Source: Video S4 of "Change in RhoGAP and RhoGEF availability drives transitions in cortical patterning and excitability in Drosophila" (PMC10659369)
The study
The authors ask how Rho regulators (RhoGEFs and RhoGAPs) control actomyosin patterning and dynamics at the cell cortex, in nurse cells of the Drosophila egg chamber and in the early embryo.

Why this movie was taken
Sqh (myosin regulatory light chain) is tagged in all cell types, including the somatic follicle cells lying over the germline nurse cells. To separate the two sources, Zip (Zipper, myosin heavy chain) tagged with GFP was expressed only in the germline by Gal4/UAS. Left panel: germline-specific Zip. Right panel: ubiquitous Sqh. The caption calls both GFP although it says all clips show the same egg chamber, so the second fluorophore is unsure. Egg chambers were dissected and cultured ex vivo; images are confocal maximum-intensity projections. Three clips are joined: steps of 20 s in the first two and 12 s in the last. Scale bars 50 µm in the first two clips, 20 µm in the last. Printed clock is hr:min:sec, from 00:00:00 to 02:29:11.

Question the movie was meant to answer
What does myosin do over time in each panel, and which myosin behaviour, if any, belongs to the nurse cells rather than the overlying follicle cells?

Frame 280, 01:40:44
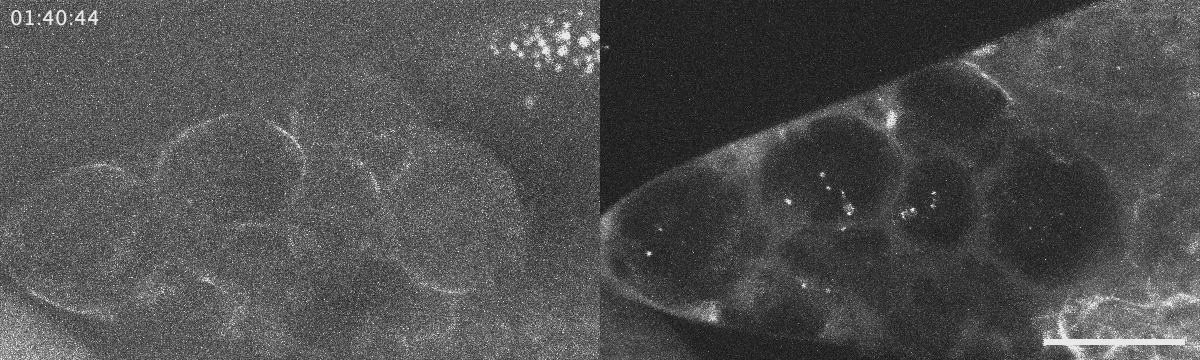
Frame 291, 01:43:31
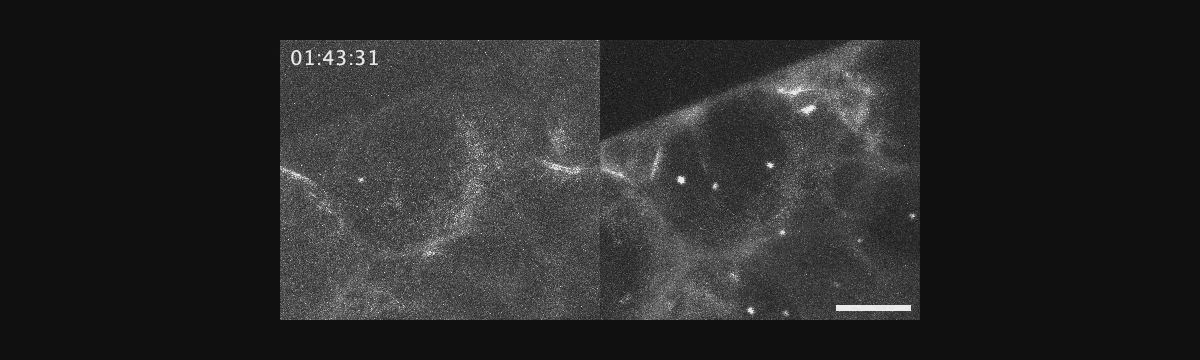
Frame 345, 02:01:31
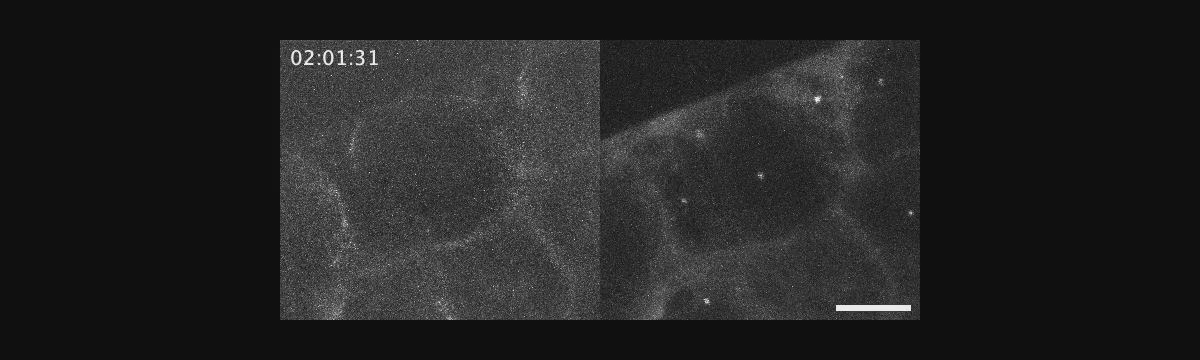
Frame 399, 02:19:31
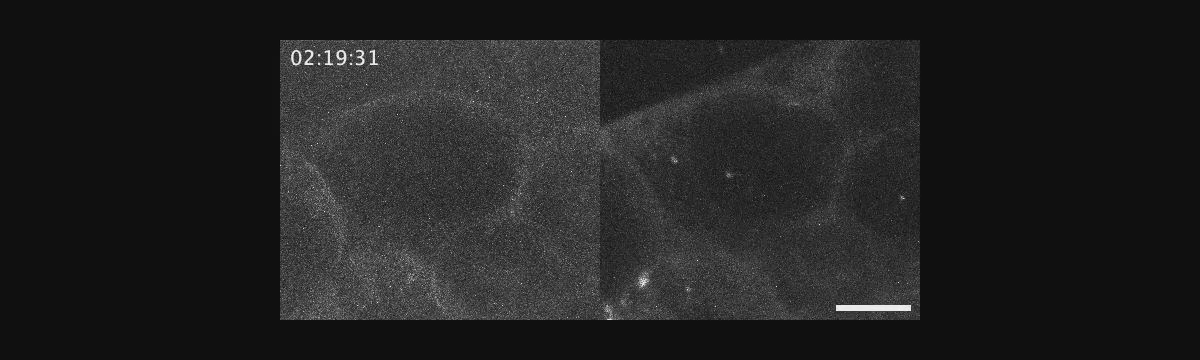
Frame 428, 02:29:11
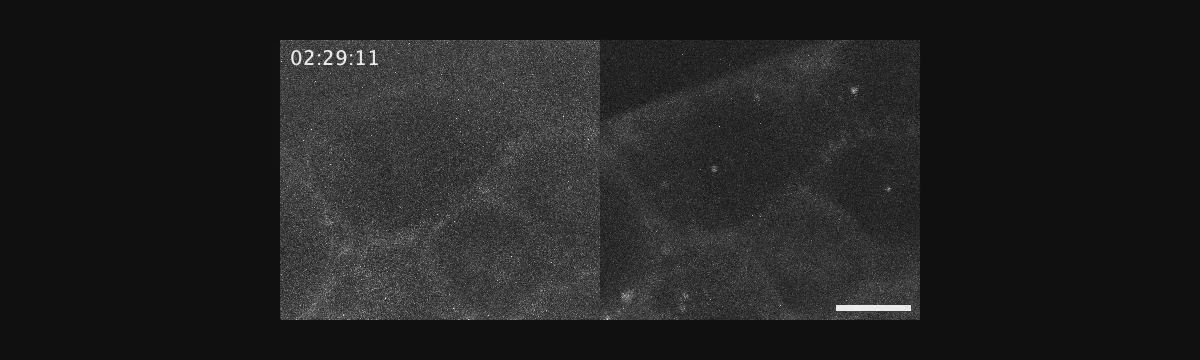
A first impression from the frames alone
A rotating cortical myosin wave keeps one direction for about four turns, and two nurse cells appear to share the same handedness. Seen: germline Zip passes from the oocyte-facing flank to the underside, anterior flank, outer face, posterior shoulder and back, in the same order on each turn. This is a wave circling one closed cortex, not scattered pulses. After its reversal at about 40-44 min, the cell beside the oocyte also runs small-neighbour border, anterior side, outer end, oocyte-facing side. Anterior is to the left and the cells are viewed from outside, so both circuits turn the same way. Established: excitable Rho-actomyosin cortices can make travelling and rotating waves. Inference: the direction may be a memory of how the wave started, may be biased by cell contacts or a ring canal, or may reflect intrinsic chirality. With two cells and one reversal, chance is fully possible.

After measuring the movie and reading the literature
Rotating myosin wave, no fixed handedness
In one fly nurse cell a myosin wave appears to circle the cell edge clockwise for roughly one and a half to three turns, while waves in a neighbouring cell switch direction, so this movie gives no sign of a built-in handedness.

During dumping, Drosophila nurse cells switch on travelling myosin waves. The first reader saw one wave circle a nurse cell for about four turns and a second cell turn the same way, and wondered about a shared handedness.

Some tests cannot be run here: the far side of the cells and the ring canals are not visible, and too few cells are available to score handedness. The test for repeats came out negative.

One-way circling was significant in 1 of 6 cell tracks in this movie and 0 of 6 in Videos S1 and S3, where power is low and some outlines poor. In that one cell, the upper cell of the last clip, the signal moves clockwise from frame 291 to 345 in germline Zip (directionality +0.91, p=0.024) and Sqh (+0.96, p=0.002), against sectors pulsing independently. After correction for 16 tests only Sqh holds. The front also crosses the cell's near face, which favours a continuous wave over pulsing neighbours. Phase advances 2.6-3.1 turns by frame 363 with one outline but 1.5 with another, which continues later. So rotation is likely, while four turns in one direction is not established. The printed clock is probably wrong: Fig. S2E puts 48 s between images matching frames 295 and 299, so a turn lasts about 5.5 min, not 9.2.

The second cell argues against a fixed handedness. Beside the oocyte, waves about 14 frames apart cross the anterior side counterclockwise (frames 72-125), then clockwise (129-171), in windows chosen after seeing the kymograph. The reversal the first reader noticed is thus confirmed in this one cell. A full circuit is not: two waves meet at the small-neighbour border near frame 105, and whole-outline directionality is not significant. Repeated emission from one site fits this cell better, though no site was located.

The best reading is an excitable cortex that can briefly hold a circulating wave and can run either way. What sets or reverses direction is untested. A weak bias shared by cells cannot be excluded; a fixed rule is contradicted.

The paper reports these waves and shows two moments of this one; the passages I read do not discuss its rotation or reversal. The nearest opened papers describe periodic waves travelling around mouse blastomeres and Rho spirals with paired, opposite defects in frog oocytes. The earlier nurse-cell wave paper was not available, so priority is open. I rate this a new case of a known kind, of modest interest.

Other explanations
1. Intrinsic chirality shared by nurse cells. FOR: both cells look clockwise at the end; 4 of 4 S1 tracks have positive DI, none significant. AGAINST: about 50 frames of counterclockwise waves in the oocyte-side cell; negative DI in S3 and in clip 2 upper, not significant. As a weak bias untestable with these numbers; as a fixed rule contradicted. About 7%.
2. Repeated emission from a fixed site sweeping an arc, not circling. FOR: in the oocyte-side cell the arc takes about 23 frames while waves come every 14, and two waves meet at 90deg; fronts seem to part from one side in S3 (by eye). Favoured for the oocyte-side cell (about 65%); for the upper cell about 20%. Emission site not located.
3. Neighbours' pulses at shared borders, or follicle-cell signal. FOR: projection mixes borders; corrected Zip p is weak. AGAINST: germline Zip shows it; Sqh p=0.002; the front crosses the cell's own face. About 10%.
4. Drift, splice, scaling. AGAINST: repeated frames only at 172-181 and 282-290, outside the windows; no jump inside the last clip. Shape change and bleaching may affect phase late in the clip. About 3%.

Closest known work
Nearest opened: PMC8982894: periodic actomyosin waves travel around mouse blastomeres, with period and velocity measured; same kind of circling cortical wave; passages read do not give handedness. PMC10659369 (source; opened): same cells and waves, without rotation sense or reversal in the passages read. PMC9206115 (opened): Ect2 plus a Rho GAP makes spiral Rho waves in frog oocytes, defects in pairs of opposite charge; differs in organism and in flat spirals. PMC8484676 (abstract only): Rho wave domains in starfish oocytes. Left as new: in nurse cells, one wave rotating for about 1.5-3 turns (n=1) and one reversal of a wave train (n=1). The source's reference 13 on nurse-cell waves was searched by title as recalled and not found, so earlier description of revolving waves cannot be excluded.

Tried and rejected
First automatic outline of the oocyte-side cell was too large; replaced by fitted ellipses. The last-clip Sqh column of a check used a wrong panel offset and is ignored; its Zip result is kept and disagrees in part with a check on turns. Adjacent-sector lags are ambiguous because the lag range exceeds half a period. Whole-outline phase of the oocyte-side cell suggests 2.9 clockwise turns at 130-171, but its DI is not significant, so not counted as turns. Clip-1 central cell: too little Zip contrast, DI 0.00. Clip-2 anterior and posterior cells: DI +0.14 (p=0.72) and -0.15 (p=0.68); the posterior cell's local slope changes sign near frame 232, not tested further.

